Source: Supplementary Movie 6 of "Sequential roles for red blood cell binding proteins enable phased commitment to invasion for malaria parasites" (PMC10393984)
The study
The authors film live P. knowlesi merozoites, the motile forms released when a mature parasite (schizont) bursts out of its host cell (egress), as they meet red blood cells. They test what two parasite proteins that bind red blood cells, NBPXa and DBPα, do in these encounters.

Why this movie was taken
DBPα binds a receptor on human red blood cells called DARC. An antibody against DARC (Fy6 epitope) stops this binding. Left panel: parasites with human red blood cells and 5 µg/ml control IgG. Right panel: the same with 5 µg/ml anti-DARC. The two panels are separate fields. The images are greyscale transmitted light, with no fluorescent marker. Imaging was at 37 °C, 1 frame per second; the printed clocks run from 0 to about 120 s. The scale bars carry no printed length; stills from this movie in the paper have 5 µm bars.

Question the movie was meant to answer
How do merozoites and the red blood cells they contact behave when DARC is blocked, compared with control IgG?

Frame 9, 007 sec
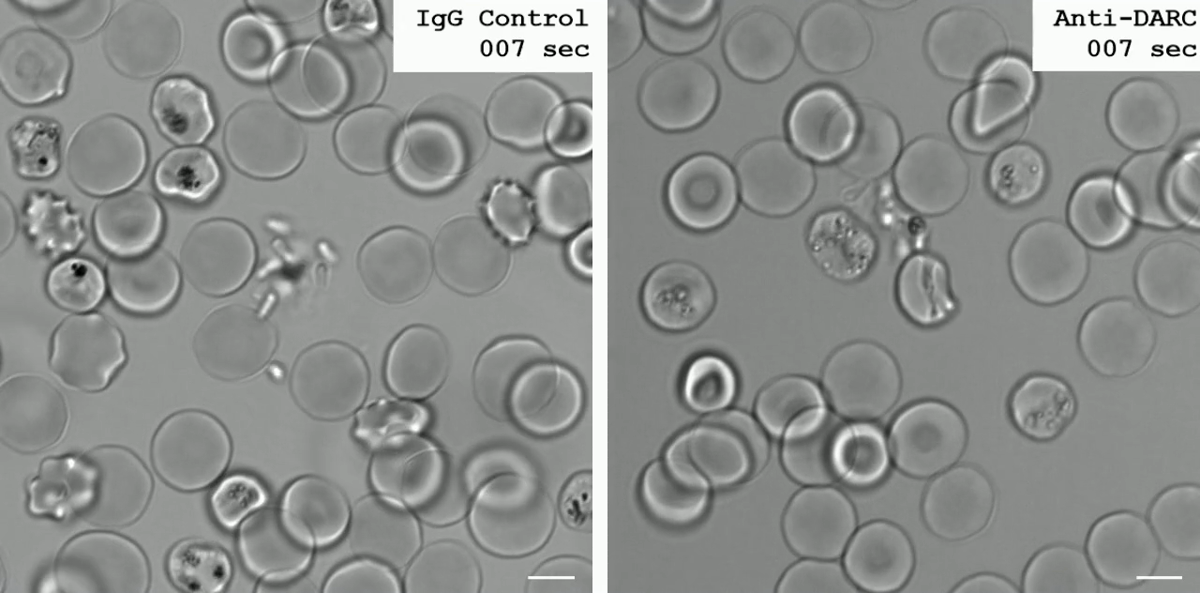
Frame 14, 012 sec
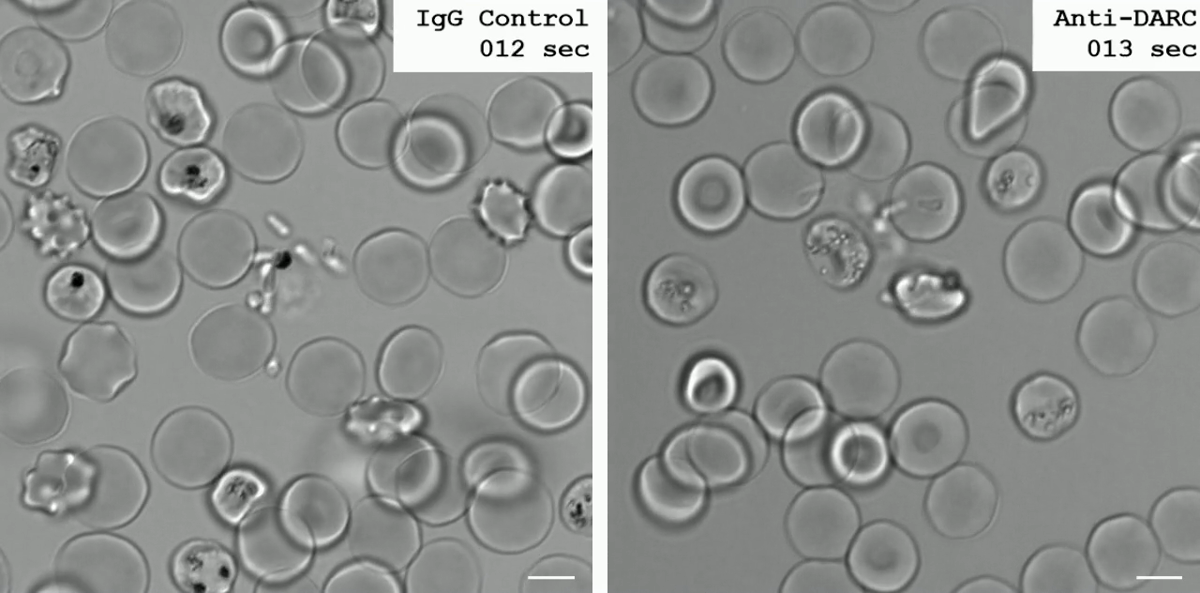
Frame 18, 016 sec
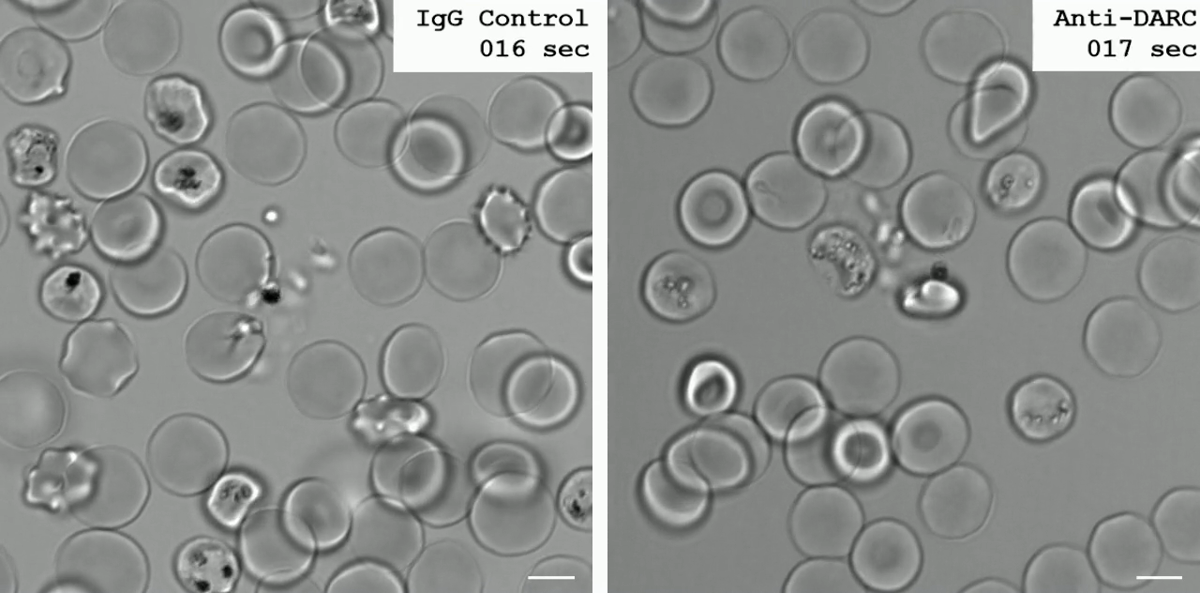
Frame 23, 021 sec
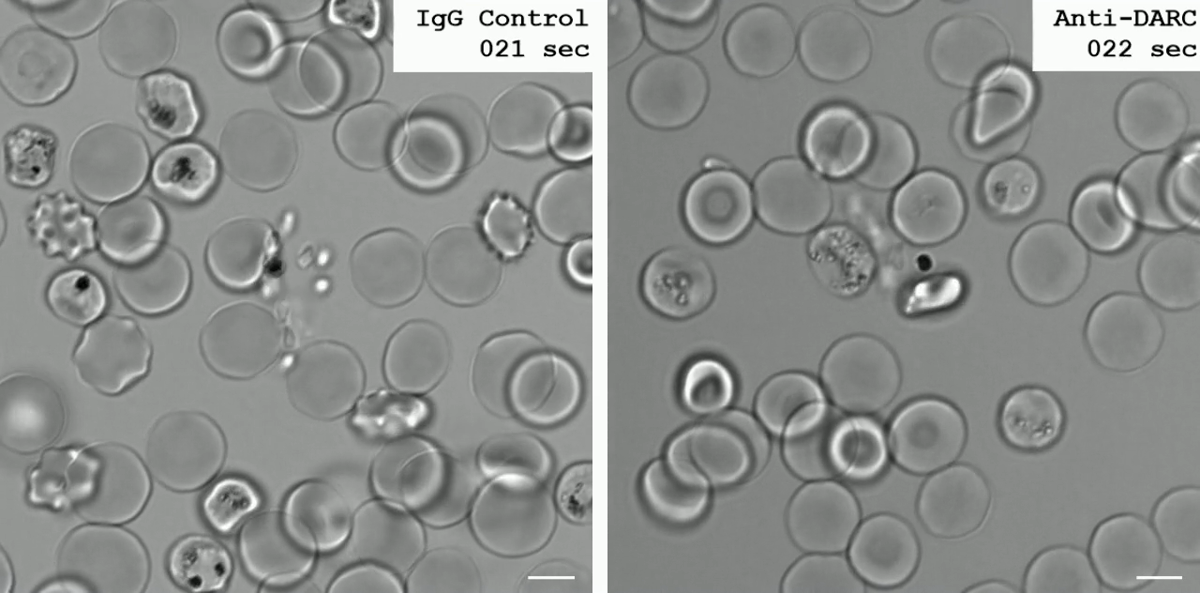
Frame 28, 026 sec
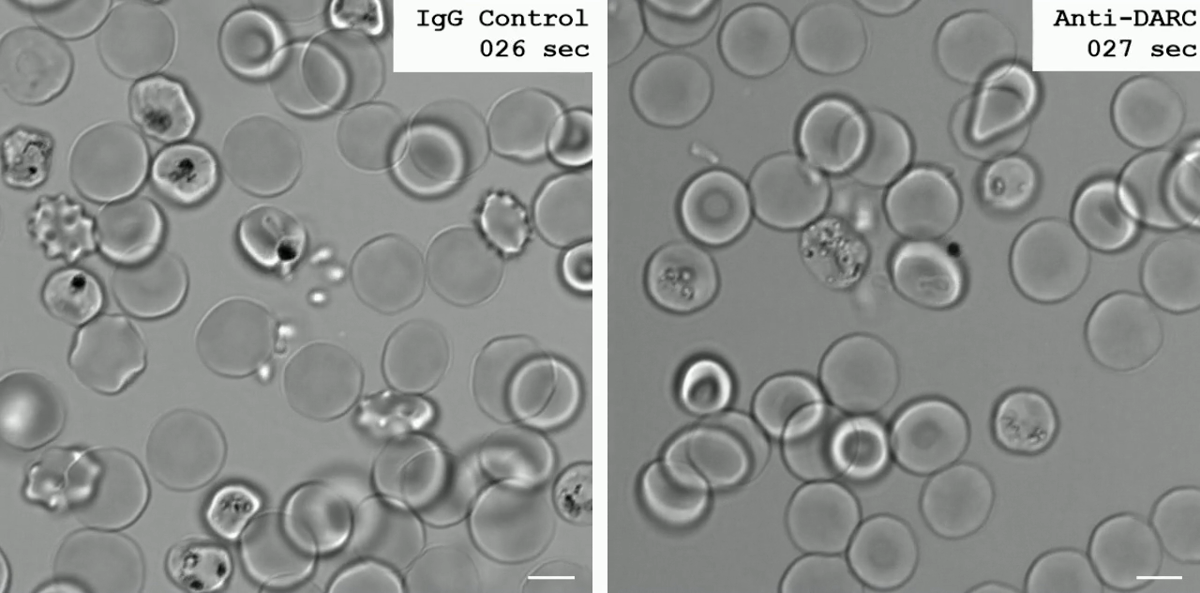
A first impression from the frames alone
Strong host deformation persists with DARC blocked, but three successive episodes end in release. Seen: one host folds from about 4-7 s and is a nearly smooth oval by 33 s; a second dents at 41-43 s, is strongly creased at 49-51 s and round by about 54 s; a third is folded and twisted at 70-77 s and springs open by about 79 s. In each case an apparent merozoite is later free of the host. Established: DBPα binds DARC, and this antibody blocks that binding. Inference: traction and deformation do not need the DBPα-DARC bond and probably use NBPXa or other adhesins, placing DBPα at a later commitment step. The control also shows no certain entry, so one clip cannot show that commitment is what fails.

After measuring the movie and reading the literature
One parasite strongly bends cells, then leaves
With the receptor DARC blocked, malaria parasites still fold red blood cells hard but let go without entering, which the paper already reports; in this one clip, one parasite takes part in folding two cells in a row.

Tests that would settle cause (many egresses, antibody occupancy, ligand loss) cannot be run on one clip. The mechanism below therefore rests on the source paper; the clip supplies what is seen.

A P. knowlesi merozoite normally glides over a red cell, folds its membrane, stands on its tip and enters. With DARC blocked, 3 of 3 named cells fold and reopen, and a merozoite is later free of each. The cell below the burst schizont creases at frame 5-6, stands folded on edge to 27 and is smooth by about 35. The second is dented at frame 42, deeply creased at 49-53 and round at 54-55; the third is dented at 69, folded to 77 and open by 80. Texture rises from 3-6 grey levels to 60, 24 and 42, against 3.5-5.3 in an undisturbed cell. No splice explains it. Texture in the third cell stays high after it opens; by eye this is tilt.

Tracking adds one point. The merozoite leaving the first cell reaches the second, and the one leaving the second reaches the third. One merozoite thus deformed two cells in succession, for about 12-14 and 10-11 s. Whether it folded the first, for about 22 s, is unresolved because several merozoites touch that cell. The first cell is folded again, without release, at the end.

The first reader missed an entry in the control, marked at 93 s in Fig. 4a. The control panel also holds a cell deformed for most of the clip with no entry I could see, so this behaviour is not exclusive to the blocked panel.

The interpretation, that strong deformation does not need the DBPα-DARC bond and DBPα acts later, is the paper's conclusion: 0 against 56 invasions over 20 egresses each, unchanged deformation scores, no calcium events, a matching PvDBP knockout, and no score 3 deformation without NBPXa. Fig. 4a prints the second episode. Incomplete block is unlikely at about 17 times the EC50, although I saw no occupancy measurement. None of the 4 other movies opened tests anti-DARC.

What remains is small. The authors say strong deformation semi-commits and depletes a merozoite, with 3/15 repeating it. Their illustrated merozoite looks like one of these exceptions. That early release preserves the ability to retry is a guess from one parasite, and the long first episode speaks against it if the same merozoite made it. The nearest other paper opened, Weiss 2015 in P. falciparum, uses the same scoring and has deformation before later steps. The main finding is already published from this very movie.

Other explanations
1. Incomplete block leaves enough DARC: about 4%. Against: dose about 17 times the EC50, on the plateau of the growth-inhibition curve, 0 invasions, and the knockout still deforms. No direct occupancy measurement seen.
2. Ordinary failed contacts, independent of antibody: about 4% as main cause. For: unproductive deformation in the control panel. Against: 20/22 score 3 contacts with human cells normally lead to invasion; Fig. 1b shows no clear score 3 among human 'non' or 'intermediate' contacts.
3. Focus, tilt or debris instead of traction: under 3% for RBC2 and RBC3, where an elongated merozoite lies in or at the crease before and after folding. It may contribute to RBC1 (haemozoin body, several merozoites) and explains the late RBC3 shading.
4. Different merozoites: contradicted for RBC2 to RBC3 by the track; open for RBC1.

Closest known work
PMC10393984 (source, opened): same movie, same observation, same inference, with counts and knockouts. What is left: the frame-by-frame link of its example merozoite from RBC2 to RBC3, an instance of a class it already counts (3/15).
PMC4344246 (Weiss 2015, passages opened): nearest other paper. P. falciparum, same 0-3 score, strong deformation from EBA and PfRh ligands followed by later steps. Differs: EBAs share deformation there, DBPα acts after it here.
PMC6033891 (passages only): P. knowlesi invasion; Duffy appeared only in the reference list.
Earlier work on P. knowlesi deforming Duffy-negative cells without entry is cited by the source; not opened.

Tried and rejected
Automatic segmentation failed, replaced by disc texture. Splices: none. 'No certain entry in the control': rejected. One merozoite folding all three: not claimed. Continued folding of RBC3 after frame 80: rejected by eye although SD stays high. Control comparison for serial folding: the invading merozoite appears to cross the neighbouring cell without strong folding before its host (sampled frames only); other control merozoites were not tracked, so no rate can be given.

